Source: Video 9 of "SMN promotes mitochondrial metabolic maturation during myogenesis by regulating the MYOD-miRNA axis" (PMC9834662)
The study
The authors ask what SMN, the protein deficient in spinal muscular atrophy (SMA), does during skeletal muscle differentiation. They use human iPSC-derived myogenic cells, mouse C2C12 cells, and muscle stem cells (MuSCs) from neonatal Δ7-SMA model mice and wild-type mice, and also test adding microRNAs miR-1 and miR-206.

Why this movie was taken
It is the raw image capture used for motion analysis of cultured myotubes. MuSCs from the gastrocnemius of Δ7-SMA mice were differentiated in 2% horse serum for about 3 days. This is the Δ7-SMA condition without added miRs (probably carrying an empty lentiviral vector; the caption does not say). Myotubes were filmed with a Sony SI8000 motion imaging system under continuous square-wave electrical stimulation (25 V). Single greyscale panel, apparently transmitted light, with no fluorescent marker; the corner label reads "ROI 0". Stimulus timing, frame interval and scale are not given.

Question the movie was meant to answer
Do these myotubes move under electrical stimulation, and if so where, when and how much?

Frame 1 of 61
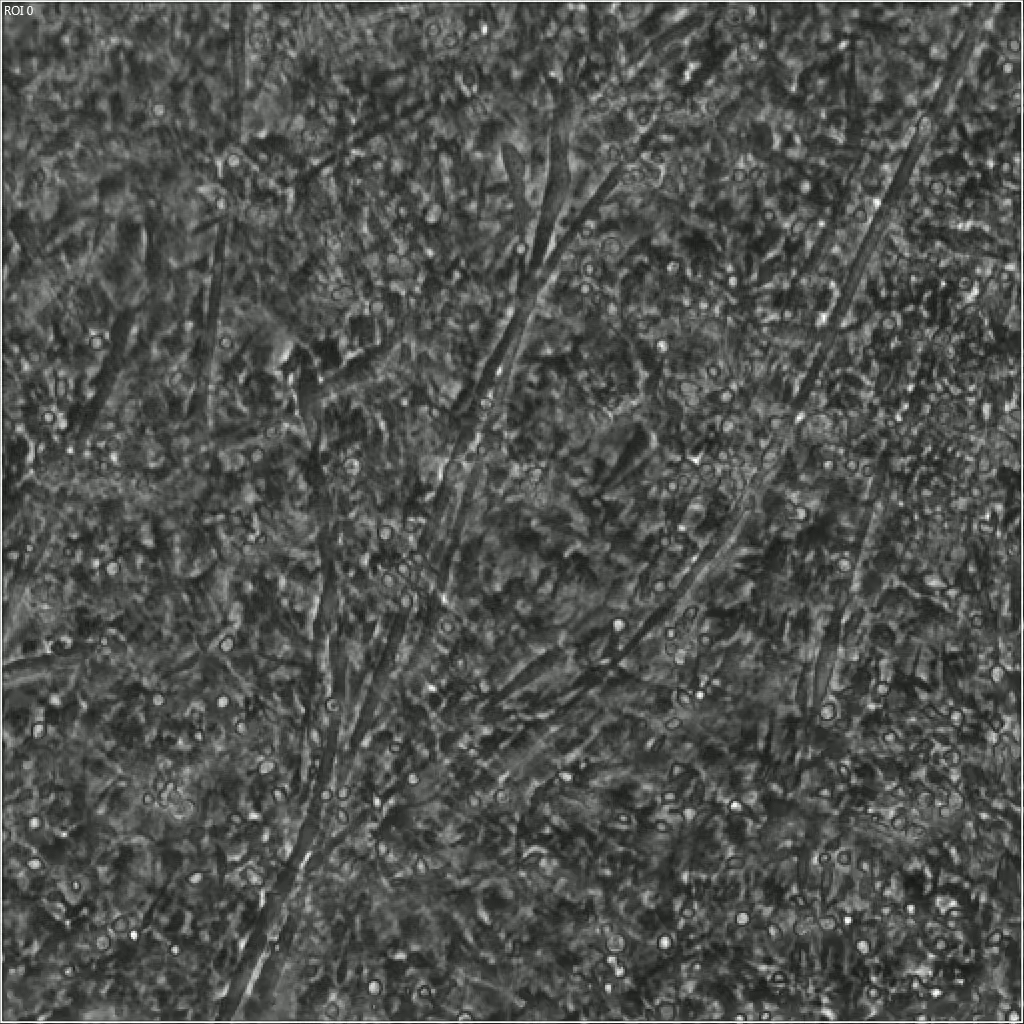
The muscle stem cells from these Δ7-SMA mice have already left the cell cycle and fused: after about three days in low serum they form long, thin, probably multinucleate myotubes that lie roughly parallel and in places meet in branching bundles, though no nuclei can be resolved. The myotubes run over a dense, rough layer that is probably unfused myoblasts, other mononucleated cells and matrix, with small round bodies on it that could be dead cells, debris or droplets.

In competent myotubes, a field pulse depolarises the membrane, voltage sensors in the T-tubules open ryanodine receptors, calcium leaves the sarcoplasmic reticulum, and myosin pulls on actin in the sarcomeres. The tube shortens against its attachments and drags its neighbours, then relaxes as SERCA pumps calcium back. The experiment asks whether SMN-deficient myotubes have built enough of this chain to move when paced. A failure could lie in excitability, calcium release, sarcomere assembly or energy supply, and motion alone would not say which.

For now the tubes look straight and extended, which suggests firm anchorage. No striations are resolved, so sarcomere maturity cannot be judged. One frame cannot show whether they are resting or already contracting; it is only the reference position for what follows.

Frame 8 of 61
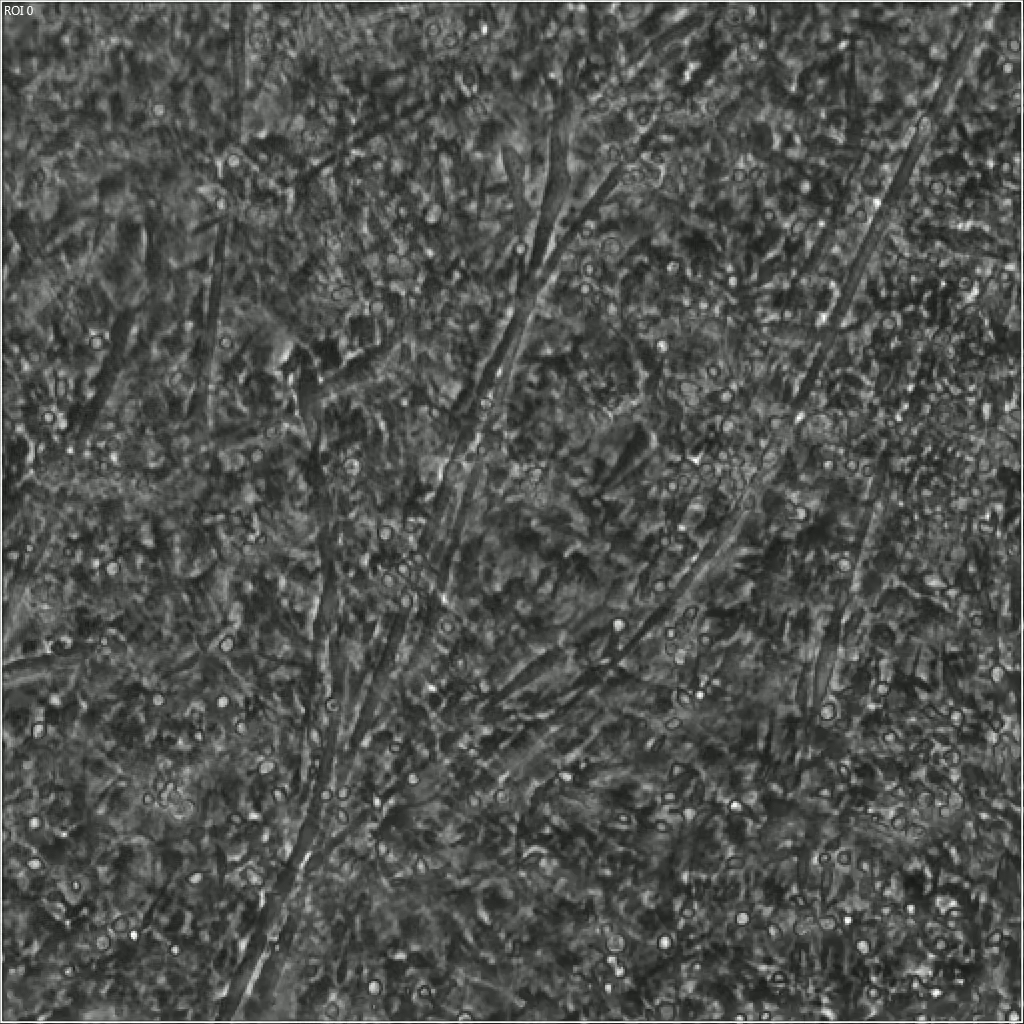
The Δ7-SMA myotubes make a first small contraction. They are still through frame 4, then from frame 5 the three arms of the fork are drawn toward their junction, and by frame 8 the pull is still growing. The blunt tip of the leftmost arm retracts with it, so its softer outline is movement and not just image quality. The distance is tiny, well under a tenth of a tube's width.

The bend of the separate long tube starts in the same frame and shifts sideways, as a curved tube does when it tightens between its attachments. The small bodies on the layer between the two stay put. Separate tubes starting together, with still cells between them, points to a shared trigger and not to one tube dragging the other; a field pulse is the likely one, although the pulse times are not given. These tubes can therefore probably complete the chain from membrane depolarisation through calcium release to cross-bridge force, but what they produce moves them very little against their attachments.

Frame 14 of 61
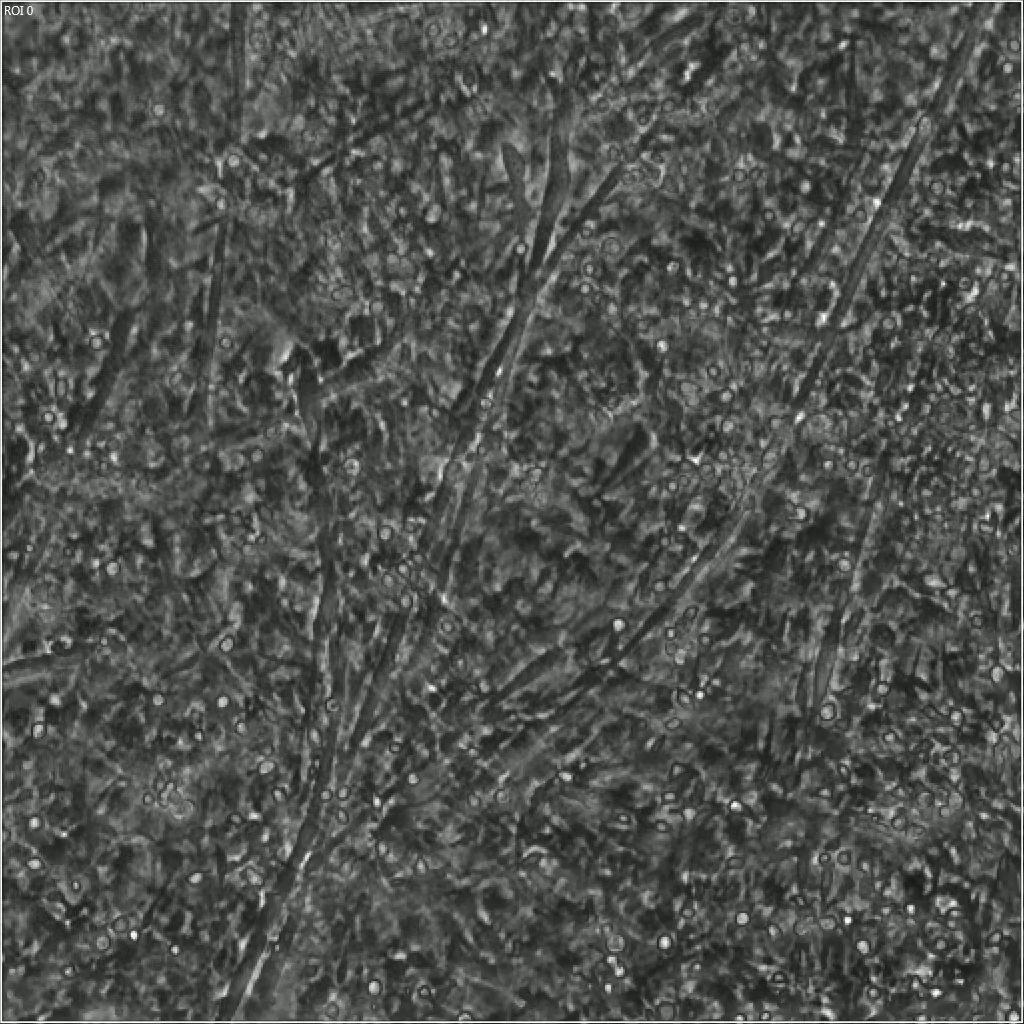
The first contraction of the Δ7-SMA myotubes peaks at about frame 9 and then relaxes. The fork arms slide back away from the junction over the next four or five frames, the blunt tip of the leftmost arm returns to where it started, and the bend of the long tube settles back. All are at or close to their starting positions by frame 14.

Shortening followed by recoil to the same length is the signature of a twitch, not of contracture, drift or detachment. Relaxation means that calcium has probably been cleared by SERCA and the cross-bridges have let go, while the stretched attachments pull the tubes back. The thick base of the bundle returns only partway and the tube beside its lower part hardly at all. They may relax more slowly, but image compression can also hold a patch in place, so that lag is uncertain.

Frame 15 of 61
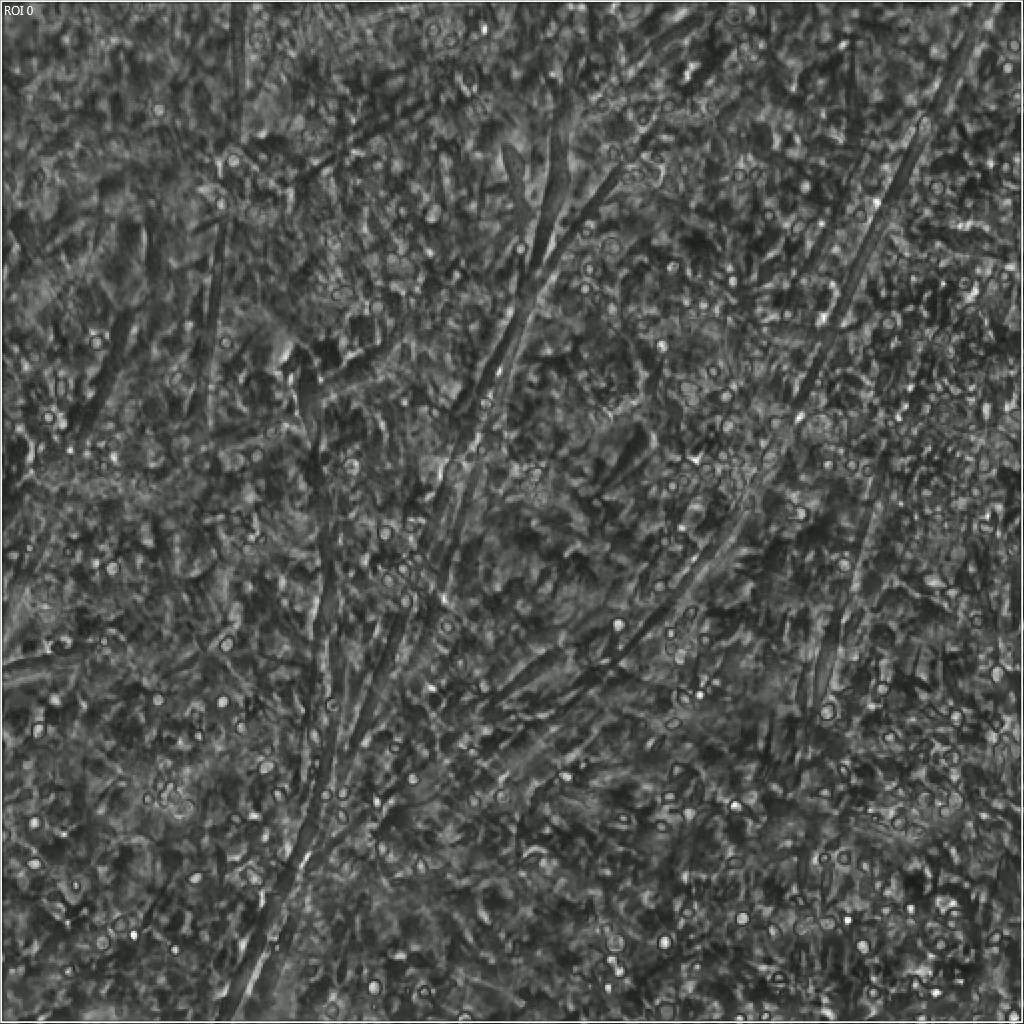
The Δ7-SMA myotubes are close to rest after their first twitch. Across this single frame step the fork arms and the bend of the long tube shift very slightly, far less than during the contraction, and the small bodies on the layer between them do not move. The shift comes with a faint change of texture over the whole field, so it is better read as image refresh than as a second, smaller twitch.

With most tubes back near their starting length, the membrane has probably repolarised and calcium is back in the sarcoplasmic reticulum, which leaves them ready to respond to another pulse.

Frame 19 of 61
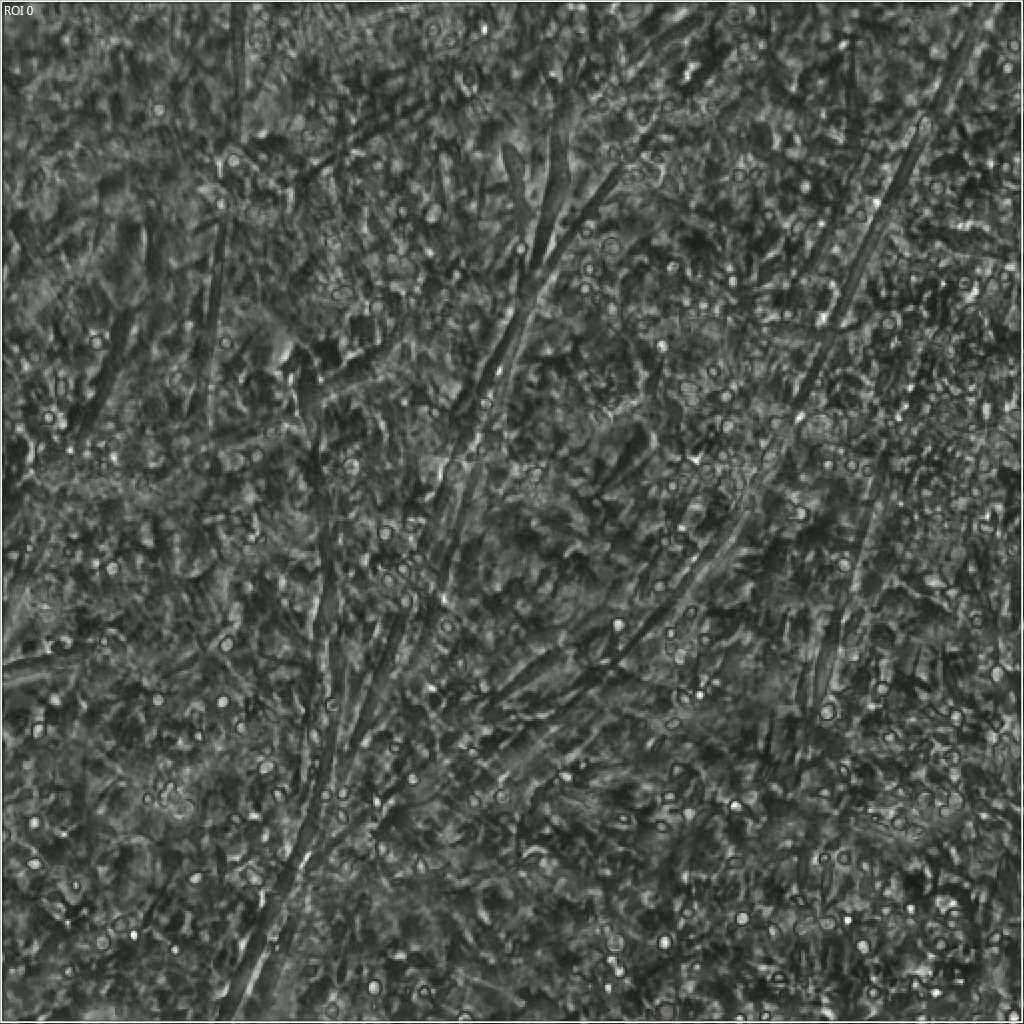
The Δ7-SMA myotubes rest between contractions. Through these consecutive frames the fork arms settle the last small distance to their starting positions, the bend of the long tube stays flat, and the stellate cell and small bodies beside the bundle are not pulled. Only the base of the bundle and the tube beside its lower part remain slightly displaced.

The pause says that the earlier pull was a discrete event and not continuous activity. It also shows that the first twitch did not trigger a following burst in the same tubes. In C2C12 myotubes, pulsed stimulation gives contractions in step with the pulses (PMC3534077), so a quiet gap like this is expected if no new pulse has arrived.

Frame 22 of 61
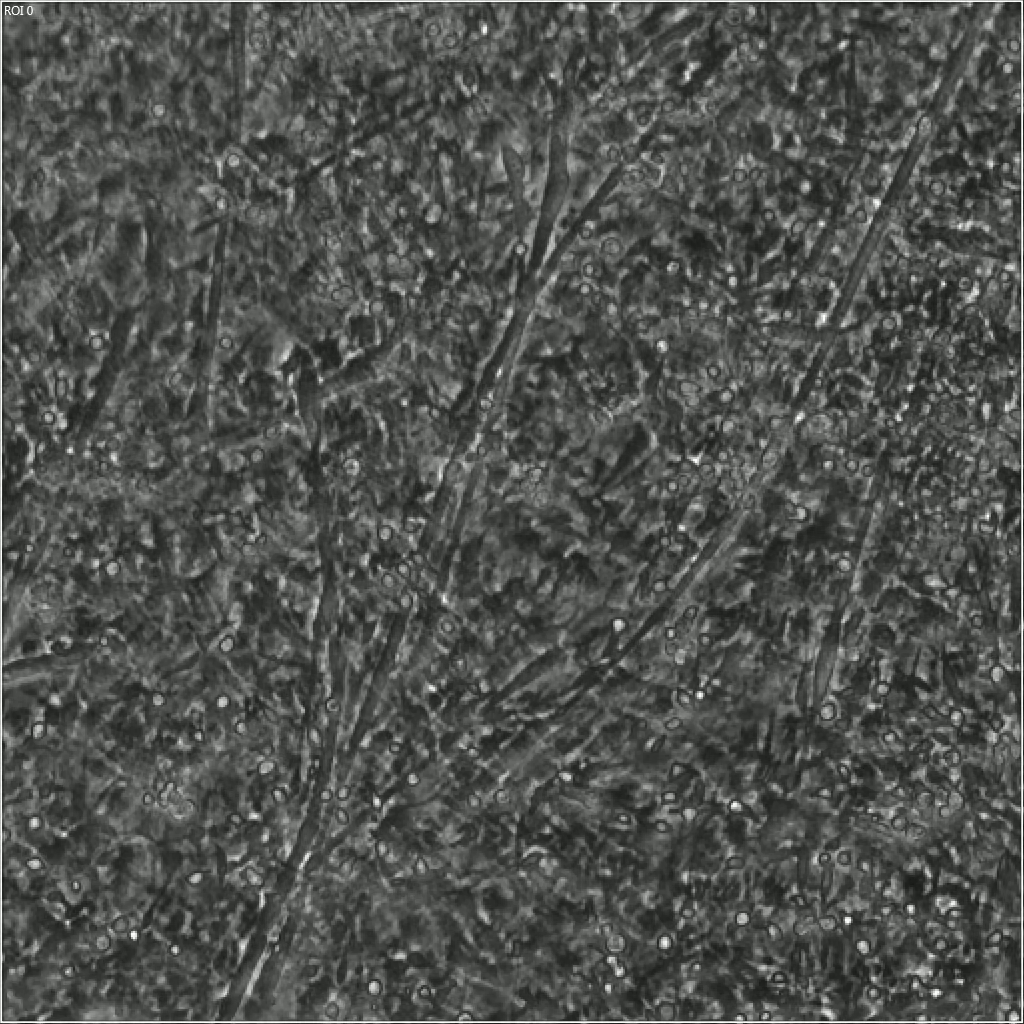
The Δ7-SMA myotubes contract a second time. They lie near rest through frame 21, then in frame 22 the fork arms jump toward the junction, the junction itself slides down the bundle, and the bend of the long tube shifts sideways. The leftmost arm's blunt tip retracts in the same frame, which accounts for its softer look.

Almost the whole movement falls within one frame interval, so this rise is abrupt, as expected when voltage sensors open the ryanodine receptors all along a tube at once. The tubes again start together, and the second contraction follows the first by about 17 frames. Two events do not prove a rhythm, but repeated contraction with a rest between them fits pacing better than a single spontaneous twitch. The travel is similar to the first and still well under a tenth of a tube's width.

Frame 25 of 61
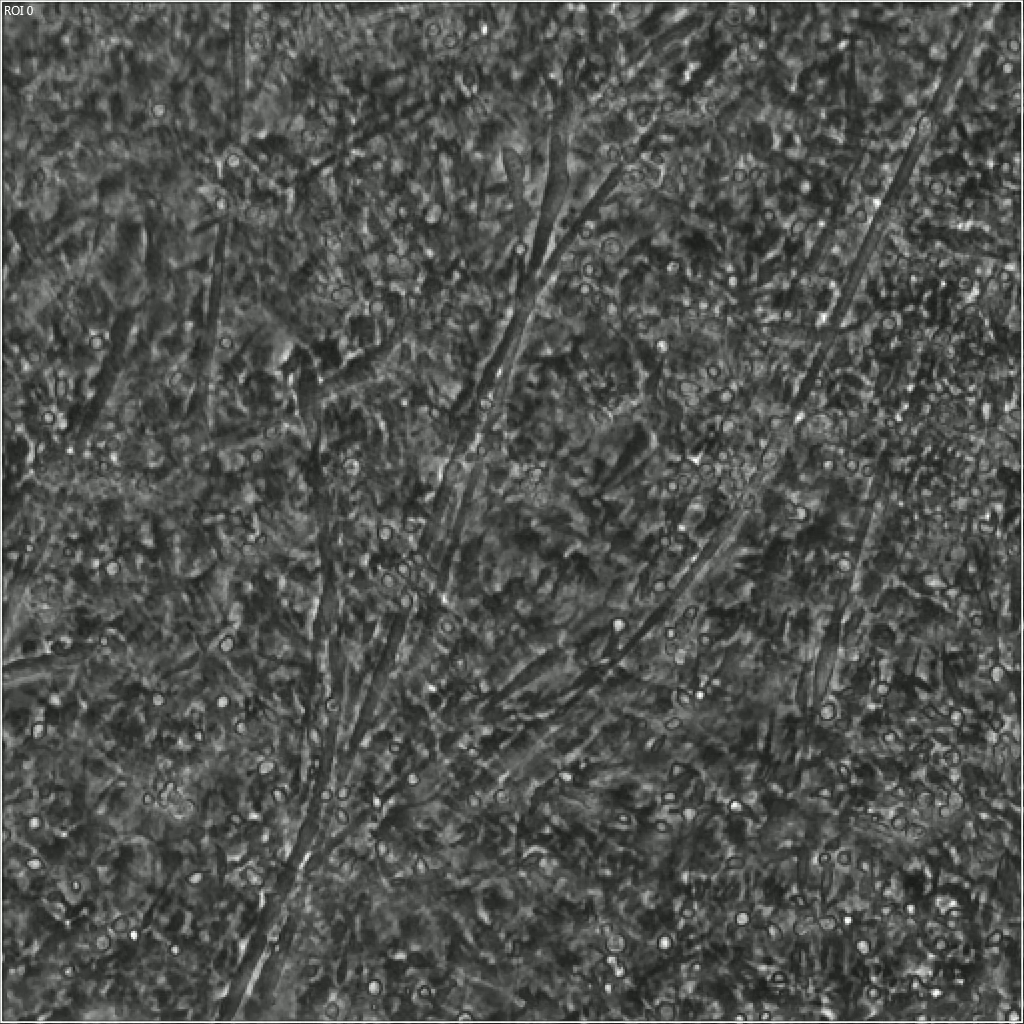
The Δ7-SMA myotubes hold their second contraction. Through these frames the fork arms stay drawn toward the junction, the leftmost tip stays retracted, and the bend of the long tube stays shifted, all at nearly constant distance from rest. Round bodies lying against the fork are carried with it, while those farther out on the layer do not move.

A short plateau means that cross-bridge force is balanced by the stretched attachments while calcium is still high. Image compression may flatten the top of the movement, so the exact time of the peak is uncertain. The bodies beside the fork moving with it shows that the tubes do transmit force to the neighbouring layer, over only a short distance.

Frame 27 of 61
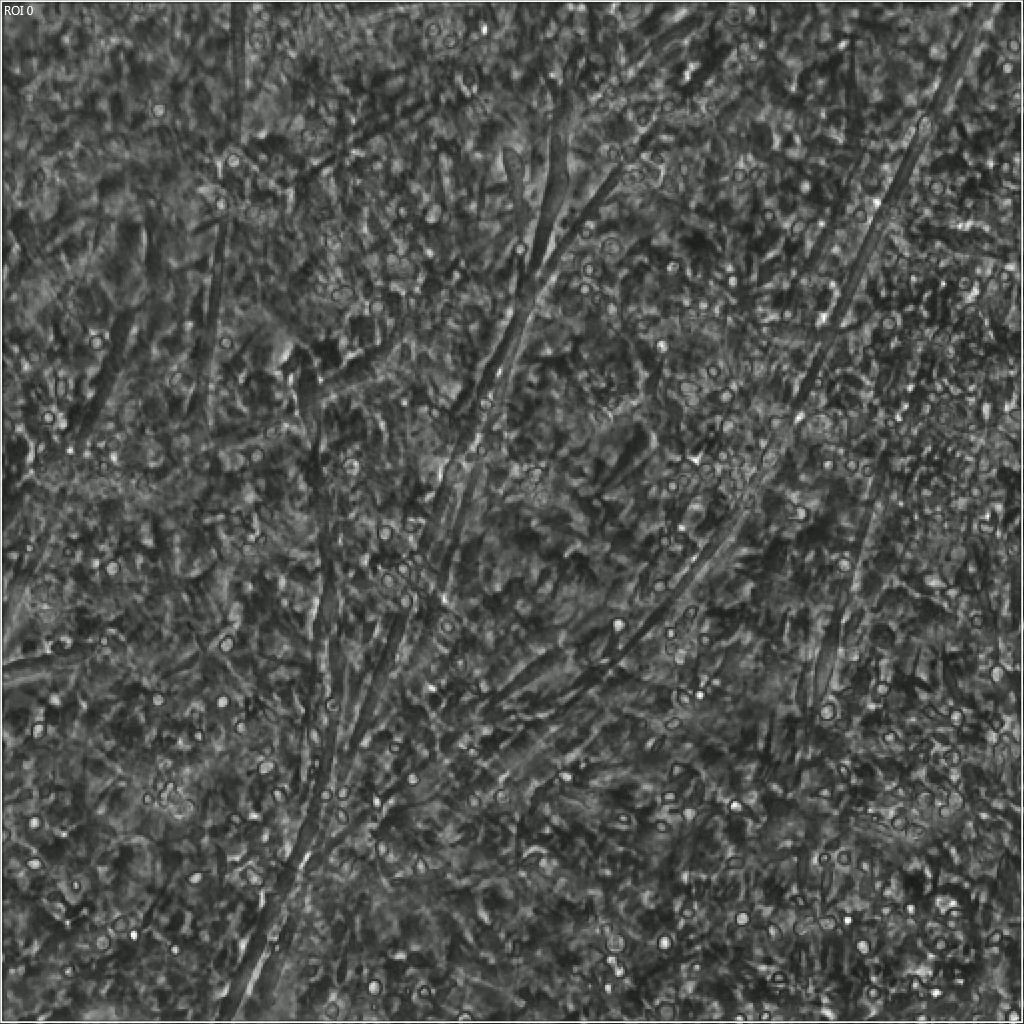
The second contraction of the Δ7-SMA myotubes begins to let go. The base of the bundle is already well on its way back, while the fork arms and the bend of the long tube have only just started to return. The straight upper stretch of the long tube, where the thin process crosses it, has moved much less than the bend lower down.

The movement is therefore uneven along one tube. A bend gives way sideways more easily than a straight stretch between firm attachments, which could explain the difference; sarcomeres assembled unevenly along a young myotube could also produce it. The early return of the base suggests that segments relax at slightly different times, but the images do not show calcium, so clearance at different rates is a guess.

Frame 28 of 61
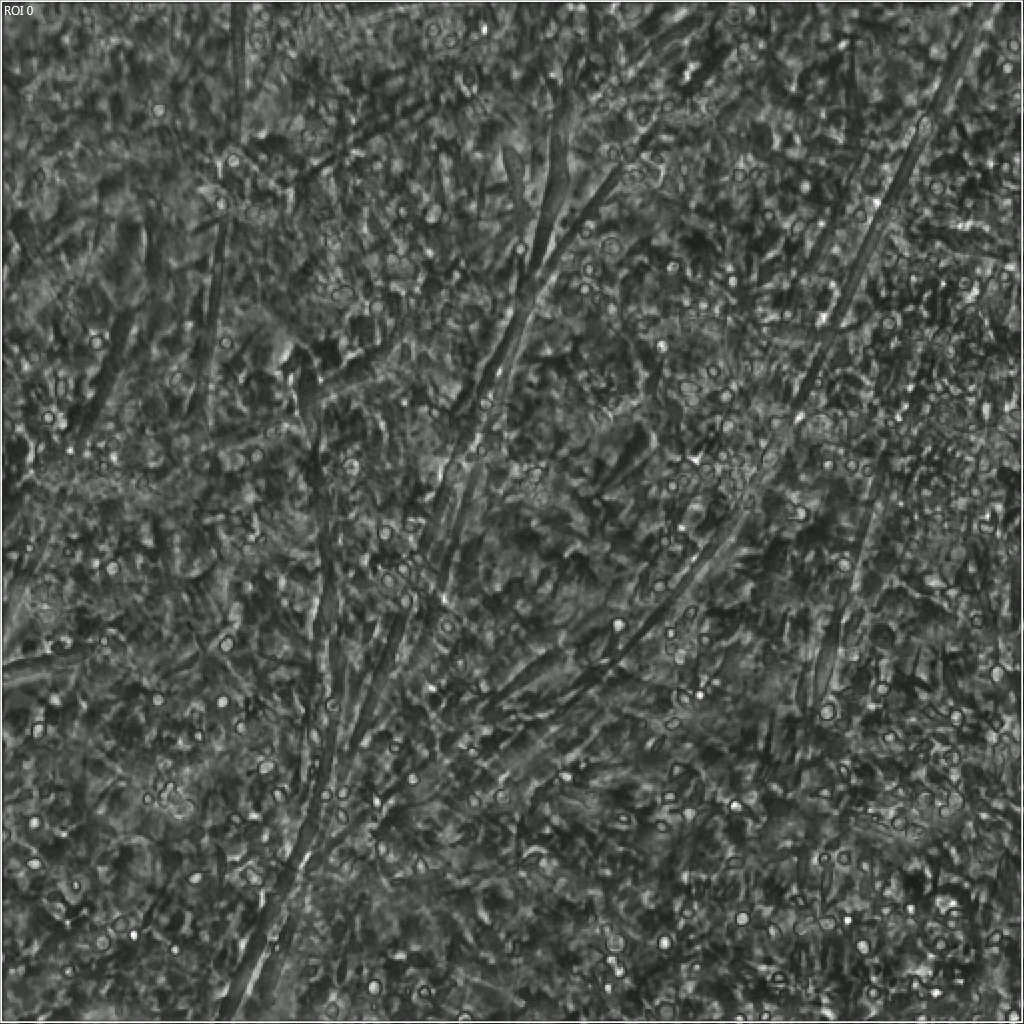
The Δ7-SMA myotubes are relaxing from their second contraction. In this one frame the fork arms recoil by about a third of their travel, the leftmost tip moves outward again, and the bend of the separate long tube swings back by a similar share.

A field pulse reaches all the tubes at nearly the same time, so responsive tubes should shorten and relax together, and the fork and the long tube do. The recoil is spread over several frames although the onset took about one. In other muscle this asymmetry is usual, because SERCA must pump calcium back before the cross-bridges let go.

